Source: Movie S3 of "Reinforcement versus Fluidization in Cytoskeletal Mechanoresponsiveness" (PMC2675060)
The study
The authors plate isolated human airway smooth muscle cells sparsely on soft, collagen-coated polyacrylamide gels, stretch them by pressing an indenter into the gel, and measure how the forces the cells exert on the gel (tractions) change over time. They compare homogeneous stretch with non-homogeneous stretch, and test the role of calcium.

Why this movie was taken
It is the calcium recording for homogeneous stretch; a companion movie covers non-homogeneous stretch. Cells were loaded with the calcium dye Fluo-4 NW (shown in grey, brighter when calcium rises) and imaged with a 20x objective at several time points before and after stretch. A single transient stretch of 10% magnitude is applied between t = 1 s and t = 11 s and then released. No drug treatment is mentioned for this movie. Single panel, 9 frames, with a clock printed in each frame, running from 1 s to 210 s; the interval between frames is not stated. No scale bar is given.

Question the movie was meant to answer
Does the calcium signal in the cell change after a single brief homogeneous stretch, and if so, when?

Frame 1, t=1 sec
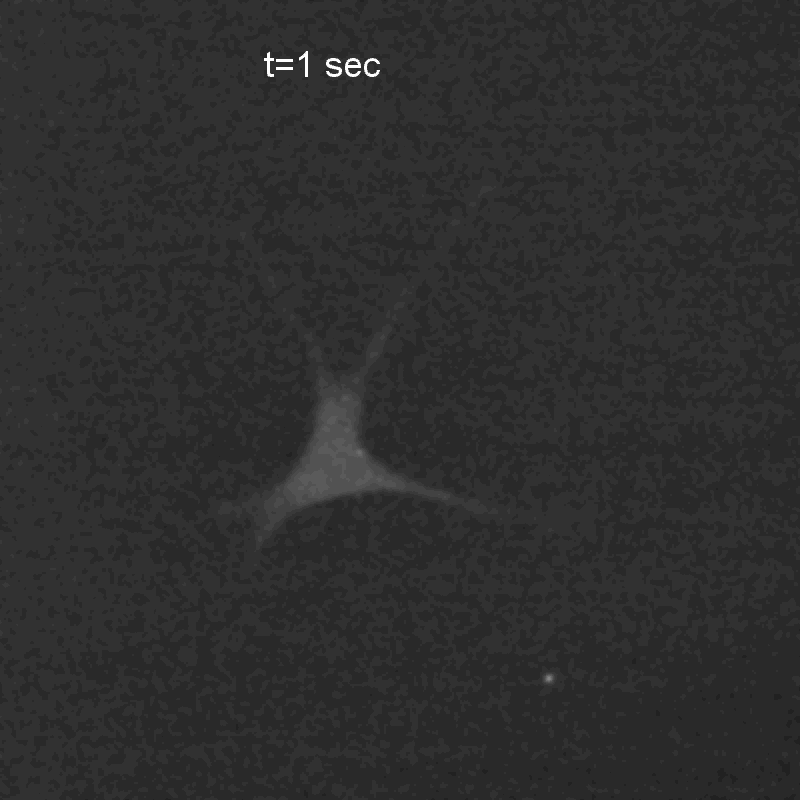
A single airway smooth muscle cell sits at rest here, with cytosolic calcium apparently low: Fluo-4 gives a dim, fairly even signal through the cell body, with no wave or local flare. The processes look fainter, most likely because they are thin and hold little dye, so brightness across the cell cannot be read directly as a calcium gradient. The small bright spot at the cell margin is probably dye trapped in an organelle or debris.

The cell body draws out into several slender arms with inward-curving edges between them, the shape expected of a contractile cell pulling on discrete adhesions. In smooth muscle generally, calcium binds calmodulin and activates myosin light chain kinase, and the phosphorylated myosin then pulls on actin; integrin adhesions pass that force to the collagen-coated gel. Calcium can enter through membrane channels, including stretch-sensitive ones, or leave the sarcoplasmic reticulum through IP3 and ryanodine receptors.

The 10% stretch begins at about this clock time and is released at 11 s, so this frame serves as the reference. The test is whether homogeneous strain triggers calcium entry or release, which could drive contraction, or whether any change in traction must arise without it, for example from direct mechanical disruption of actin and myosin bonds.

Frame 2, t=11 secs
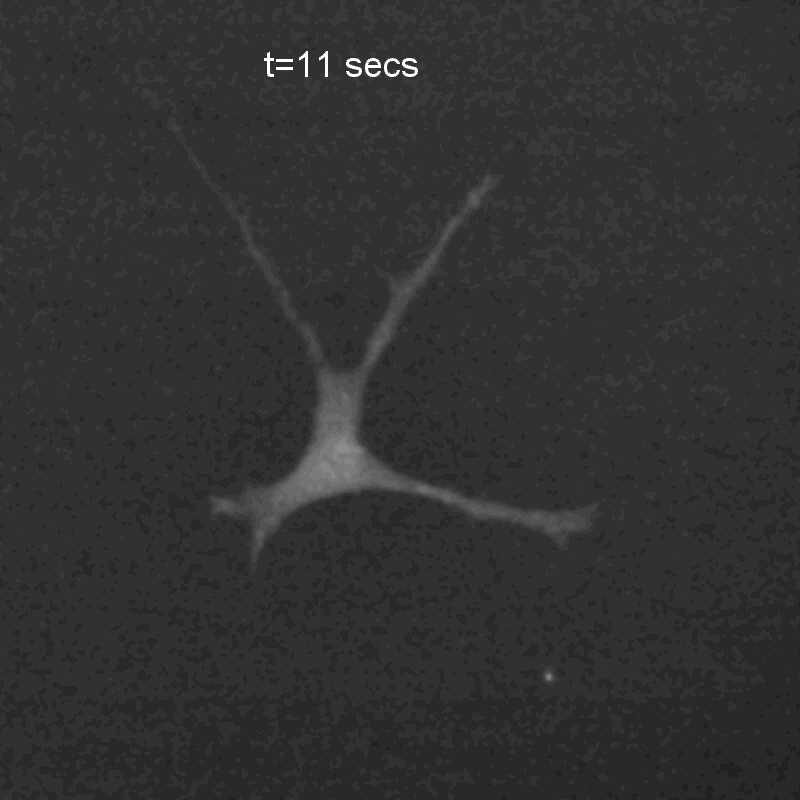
Cytosolic calcium has probably risen throughout the cell by the time the stretch is released, with the largest proportional gain in the slender arms. Above background, Fluo-4 is about 1.4–1.6 times its starting level in the cytoplasm of the body and 1.7 times in its thick central part, but several-fold higher in the arms, including the far ends of the two thicker ones. These arms cannot have grown in 10 s; they were already there, with too little signal to see, so their earlier faintness reflected low calcium as well as thinness. The detached speck nearby is as sharp as before and slightly dimmer, which argues against a purely optical change.

Thin arms have much membrane for their volume, so a response that is strongest there fits entry through the plasma membrane, probably through stretch-sensitive channels, perhaps amplified by release from the sarcoplasmic reticulum. With no frames in between, neither the starting site nor whether loading or unloading triggered it can be told. The cell's outline is essentially unchanged, so no contraction is visible, though traction could change without shortening.

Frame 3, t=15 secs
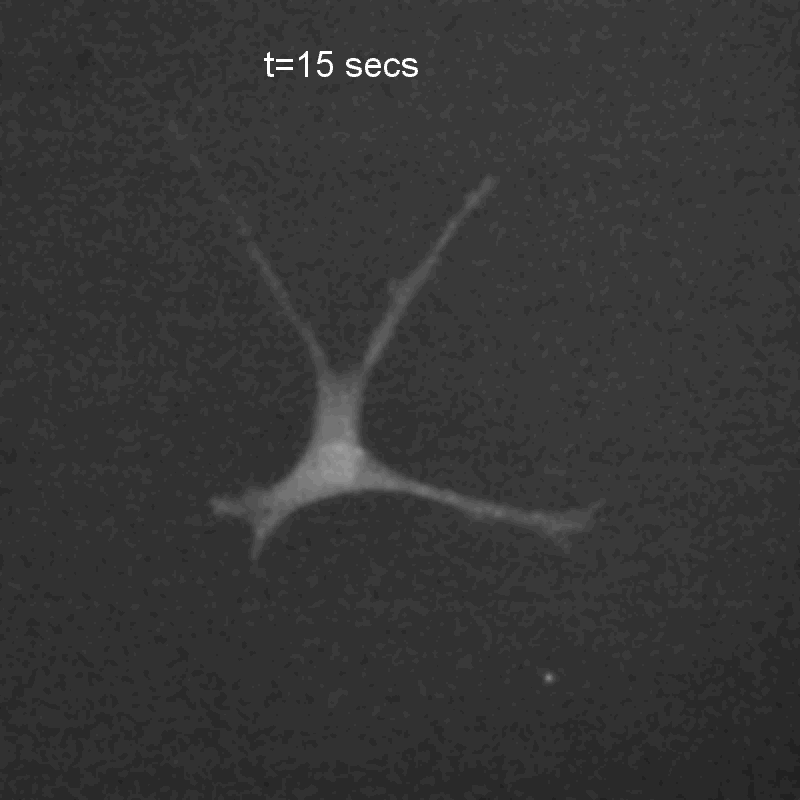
Calcium in the cell body probably goes on rising in the 4 s after the stretch is released, so the response outlasts the strain itself. Fluo-4 brightens by a further fifth or so in the probable nucleus, a rounded central region that now shows a fairly distinct border, and nearly as much in the neck and the cytoplasm beside the short lower processes. Calcium passes readily through nuclear pores, and Fluo-4 binds calcium more tightly in nuclei than in cytoplasm in heart muscle cells (PMC6373492), so the brighter nucleus does not prove that calcium is highest there.

The long arms do not join this rise. Their inner parts hold steady, and the outer ends of the two thicker ones dim slightly, although the detached speck stays as sharp as at 11 s. Their large surface for their volume may let membrane pumps and exchangers start to clear calcium sooner, though the drop is still small. A continuing rise in the body alone would fit release from sarcoplasmic reticulum around the nucleus, sustaining any initial entry. The arms hold their positions, so no contraction is visible.

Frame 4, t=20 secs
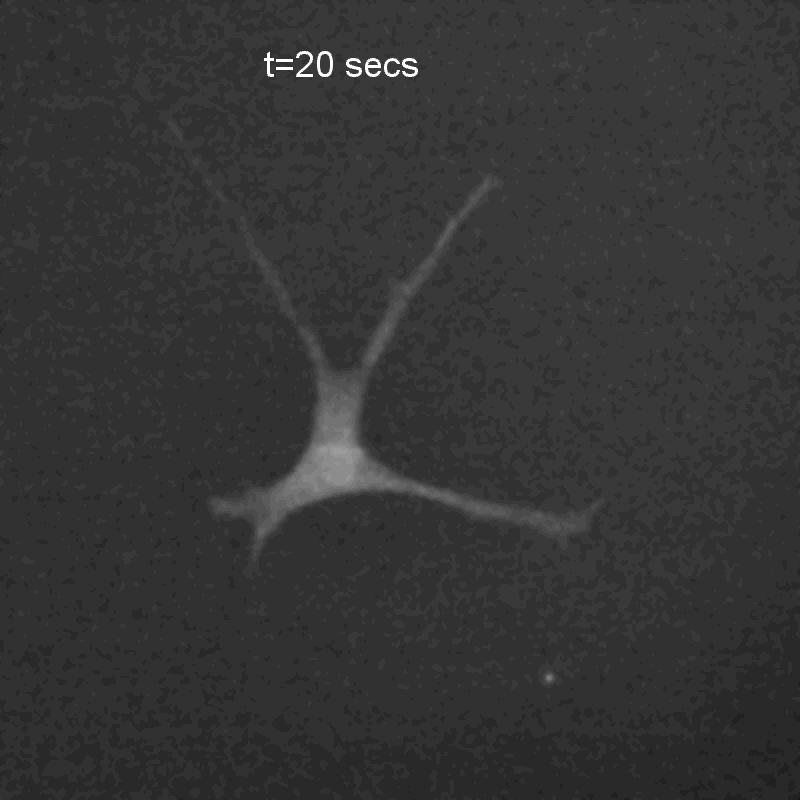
Calcium in the cell body seems to have levelled off about 9 s after the stretch was released. Fluo-4 there stays as bright as at 15 s, with neither a further climb nor a clear fall. A plateau suggests that entry and release are now roughly balanced by removal through sarcoplasmic reticulum pumps (SERCA) and the pumps and exchangers of the plasma membrane, although dye brightness alone cannot show those fluxes.

The far end of the long lower arm fades again and is now about a quarter below its level at release, while the detached speck stays nearly as bright and its total light does not fall. Earlier clearance in that arm is therefore plausible, but the upper arms do not dim further and the thinnest can still be traced to its tip, so this is not yet a rule for all arms.

All the arms keep their reach and the body its outline, so the cell neither shortens nor visibly detaches. Any change in myosin force would have to be nearly isometric, held by the adhesions.

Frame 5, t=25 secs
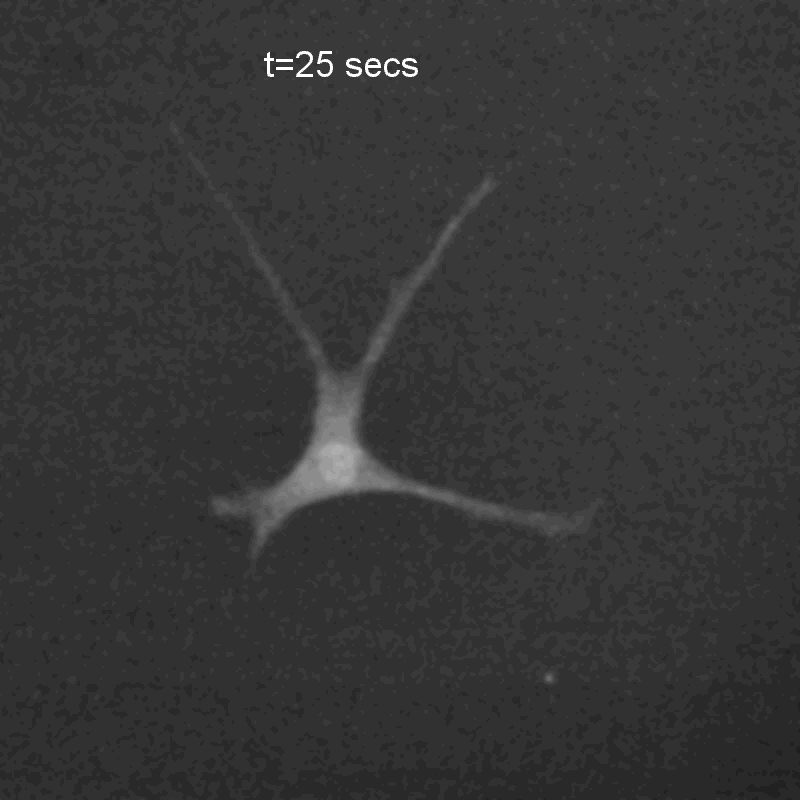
Calcium in the cell body climbs again by about 14 s after release. Fluo-4 rises by roughly a fifth in the probable nucleus, which regains a crisp, round border, and by a similar fraction in the neck and in the cytoplasm beside the short lower processes. The detached speck, which has no calcium response, becomes a little dimmer, so focus has shifted slightly, but a focus shift would not raise the light from the whole body. The second climb, after the plateau at 20 s, probably reflects renewed release from the sarcoplasmic reticulum or continuing entry; the dye cannot tell these apart.

The long lower arm goes the other way: its outer part dims again and its far end is now about 40% below its level at release, more than the slight defocus accounts for. The thicker upper arm holds steady. Calcium is probably still being cleared in that lower arm while the body gains it, although loss of dye or bleaching in a thin process could add to the fade.

The arms keep their reach and the body its outline, so if the raised calcium is activating myosin, the adhesions still hold the cell at nearly constant length.

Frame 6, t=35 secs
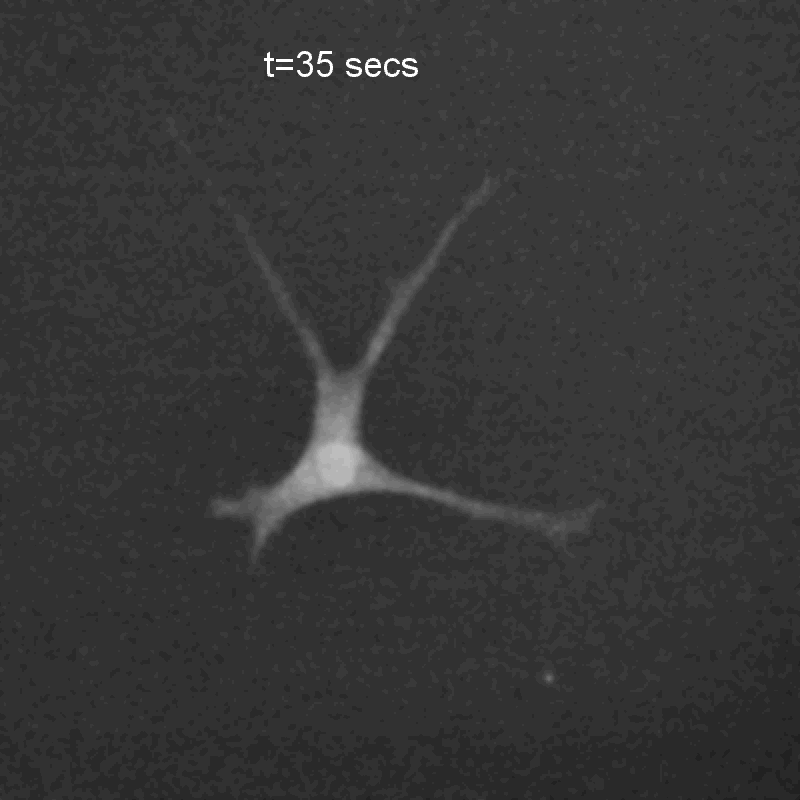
Calcium in the cell body climbs further, reaching a higher level some 24 s after the stretch was released. Fluo-4 rises by nearly a fifth in the probable nucleus and about as much in the neck and the cytoplasm beside the short lower processes. The detached speck is unchanged, so focus does not explain the rise.

The arms now behave as two zones. The inner stretches of both upper arms brighten with the body, while the outer end of the thicker upper arm drops by more than a third and the far end of the lower arm stays well below its level at release. A calcium rise that is now centred on the body fits slow release from sarcoplasmic reticulum near the nucleus better than entry over the whole membrane, which should again favour the thin arms. In cyclically stretched airway smooth muscle cells, a calcium-dependent kinase response needed IP3-sensitive stores and SERCA, while a blocker of store-operated channels had little effect (PMC9162487). A single-wavelength dye could also brighten as more of it is de-esterified inside the cell, though that would not dim the arm ends.

The outer part of the thinnest arm sinks almost into the background; without visible retraction, this is more likely lost signal than a withdrawn arm. The cell still shows no shortening.

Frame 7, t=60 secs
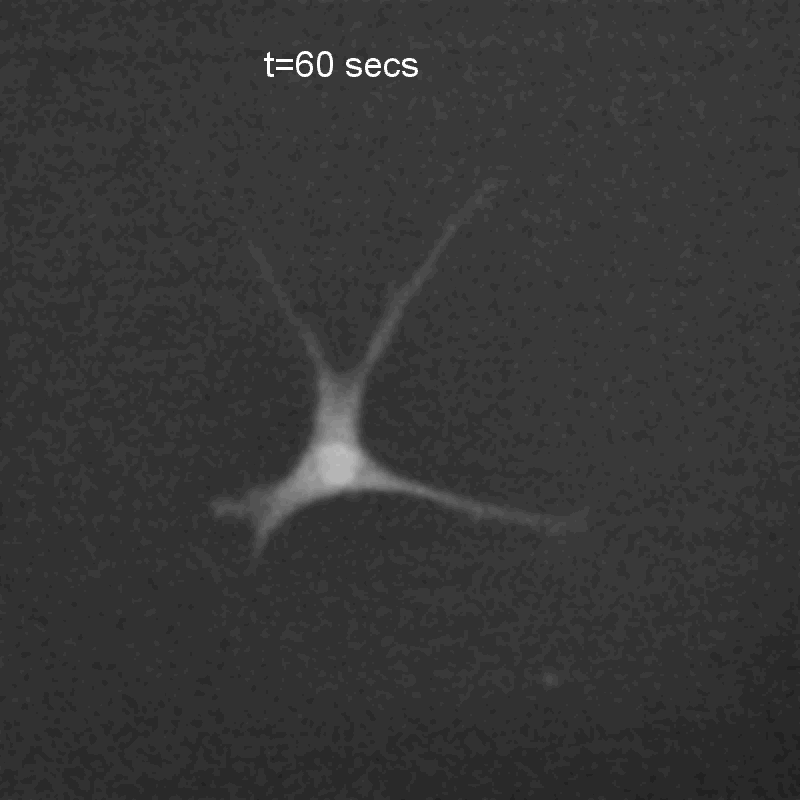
Calcium in the cytoplasm has begun to fall by 49 s after release, while the probable nucleus still holds its signal. Fluo-4 in the neck and the cytoplasm beside the short lower processes drops by about a tenth, but the nucleus stays as bright as at 35 s and so stands out more than before. Removal by SERCA and the plasma membrane pumps and exchangers presumably now exceeds entry and release in the cytoplasm. Nuclear calcium declines more slowly than cytoplasmic calcium in heart muscle cells, because it must first leave through the pores (PMC6373492), and a similar lag may operate here. The fall gives no support to ongoing dye de-esterification as the cause of the earlier brightening, though bleaching could offset it.

All the long arms fade, the outer half of the thinnest is lost, and the far ends of the two thicker ones have lost more than half of their signal at release. The calcium-independent speck also blurs, so focus has lifted somewhat, but its total light barely falls and matching blur does not remove this much from the arms. The arms have therefore probably cleared much of their calcium ahead of the body.

What remains visible of the arms keeps its course, and the body keeps its outline. The cell shows no shortening even after nearly a minute of apparently raised calcium, and its adhesions probably still hold.

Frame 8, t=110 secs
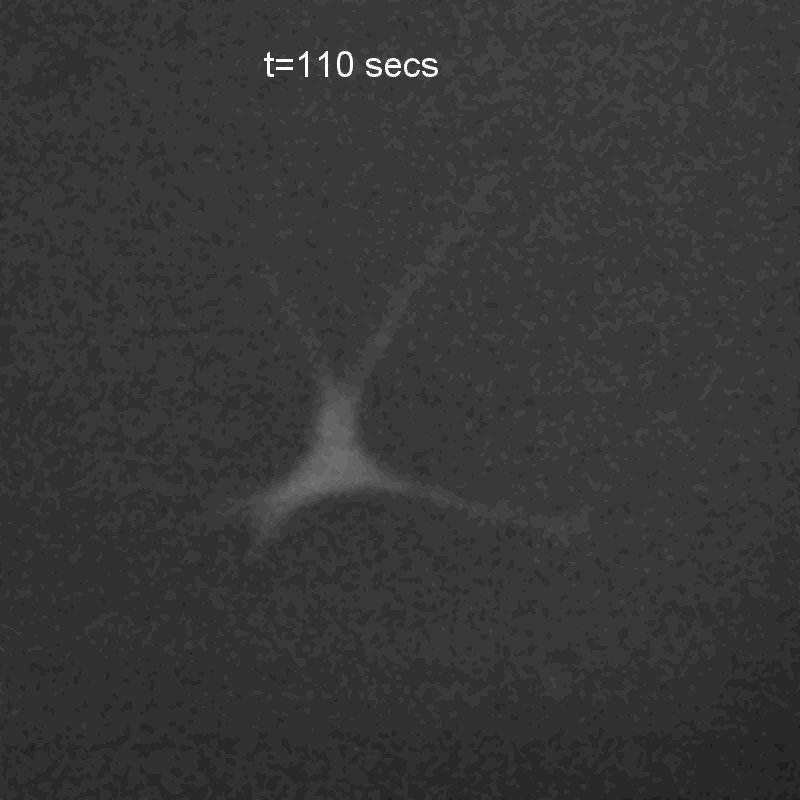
The cell has probably cleared nearly all of its raised calcium by about 99 s after release. Fluo-4 falls by more than half through the body, back to about its level at 1 s, and the probable nucleus hardly stands out from the cytoplasm around it. Removal by SERCA and by the plasma membrane pumps and exchangers presumably far exceeds entry and release over this interval, with nuclear calcium now falling too by exchange through the pores. The loss of the nuclear excess suggests that its earlier glow depended at least partly on calcium, not just on thickness.

The edges are blurrier and the calcium-independent speck has nearly vanished, so defocus, and perhaps bleaching, exaggerates the fall, but comparable blur would remove only a small part of the body's light, and the body dims without widening. The cytoplasm was already declining at 60 s; the 50 s gap hides when the nucleus began to follow.

The thicker upper arm and the lower arm remain faintly traceable along the same paths, so the cell shows neither retraction nor re-extension of them as calcium apparently falls; its adhesions probably still hold.

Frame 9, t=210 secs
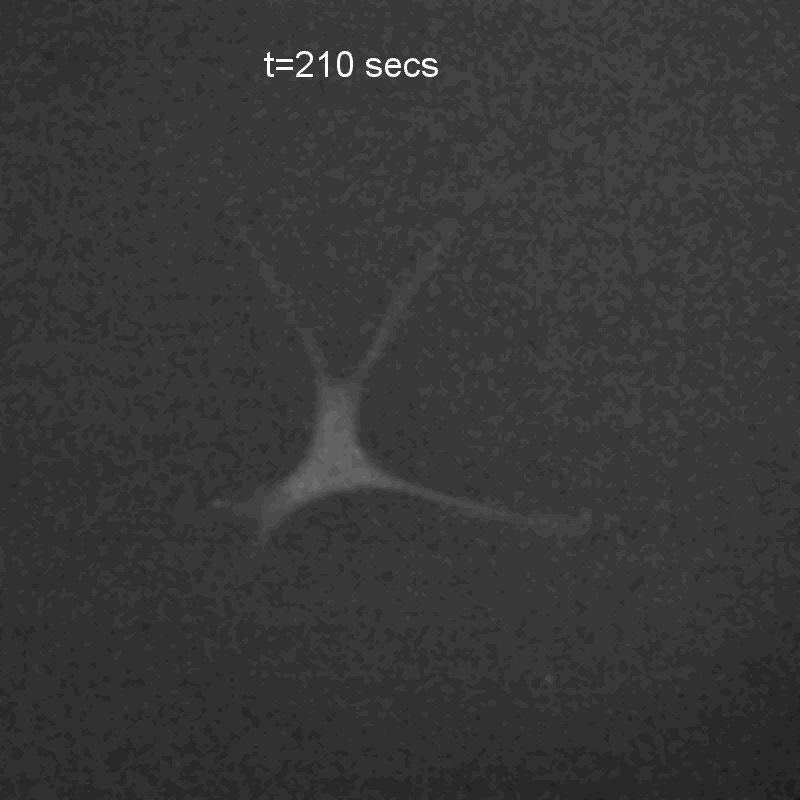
Calcium in the cell body has probably settled at its resting level by 199 s after release, because Fluo-4 stays about as dim and even as at 110 s, close to its level at 1 s, without a second rise or a bright nucleus. The lower arm and the calcium-independent speck are a little clearer, so focus has partly recovered, yet the body has not brightened, which supports a real fall at 110 s; bleaching could contribute. A steady low signal suggests that pumps and exchangers again balance calcium leak.

The thicker upper arm can be followed less far than at 110 s, but what can be traced lies on its earlier course. Its far end is about as faint as at 1 s, when the arm was probably already at full reach, so low calcium and little dye explain this as well as retraction would. The body keeps its outline.

Overall, this cell appears to show a calcium transient: raised by 11 s, when the arm ends were at their brightest, highest in the body around 35–60 s, and back near its starting level by 110 s. Without an unstretched control, stretch is only its probable cause.

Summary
This airway smooth muscle cell probably produced one slow calcium transient around a brief stretch, and its arms and body did not keep the same time. In smooth muscle generally, calcium enters through membrane channels or leaves the sarcoplasmic reticulum and, through calmodulin and myosin light chain kinase, activates myosin, which pulls on the gel through adhesions. At 1 s Fluo-4 was dim and even. By 11 s, at release, it had risen about 1.4–1.7-fold in the body and several-fold in the arms, revealing their full length. The body brightened further by 15 s, levelled off at 20 s, climbed again at 25 and 35 s, and reached about three times its starting signal in the probable nucleus. Meanwhile the far ends of the two thicker arms faded from their early high, overall, to less than half by 60 s. At 60 s the cytoplasm had begun to fall while the nucleus held. By 110 s the body was back near its starting level, and it stayed there at 210 s. SERCA and plasma membrane pumps and exchangers presumably cleared the calcium; neither they nor the calcium source was visible. The body kept its outline, so any change in force was nearly isometric. Traction was not shown; in bladder smooth muscle cells a single 10% stretch lowers traction by about 70% at once, with partial recovery in 5 min (PMC2917357), so raised calcium should not be read as raised force.

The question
Yes, the signal changes in this cell. It is higher at 11 s than at 1 s, continues to rise in the body after release, is highest around 35–60 s, and is back near its start by 110 s, staying low at 210 s. The 1, 11, 35, 60 and 110 s frames show this best, because the body changes far more than drifting focus explains. The movie answers only partly: onset falls somewhere between 1 and 11 s, so loading and unloading cannot be separated, and the cytoplasm's decline begins between 35 and 60 s, the nucleus's between 60 and 110 s. In the companion movie, a cell given non-homogeneous stretch shows a smaller, slower rise that peaks at 60 s and is gone by 210 s, so a transient is not peculiar to homogeneous stretch. One cell, a single pre-stretch frame, a single-wavelength dye and no unstretched control leave stretch a probable cause, not a proven one.

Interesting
The arm ends are brightest at release and then fade while the body goes on rising. This suggests early membrane entry, seen best in thin arms that also clear calcium soonest, followed by store release near the nucleus. I am fairly sure of the order, since the speck's steady total light argues against focus up to 60 s, and unsure of the mechanism; bleaching or dye loss in thin arms could contribute. Calcium-free medium, stretch-channel block and thapsigargin, with unstretched controls, would separate these.

The probable nucleus brightens more than the surrounding cytoplasm, holds its signal at 60 s while the cytoplasm falls, and then loses most of its excess. Nuclear calcium may outlast cytosolic calcium, which could influence calcium-dependent transcription. I am fairly sure of the pattern but not of the calcium difference, since Fluo-4 behaves differently in nuclei (PMC6373492). Confocal imaging with a nuclear stain and nuclear- and cytosol-targeted ratiometric sensors would test it.

The thicker upper arm can be followed less far at 210 s than at 110 s, but its end is only as faint as it was at 1 s, so retraction is not shown. A membrane label or tagged paxillin, with traction mapping, would show whether adhesions let go.

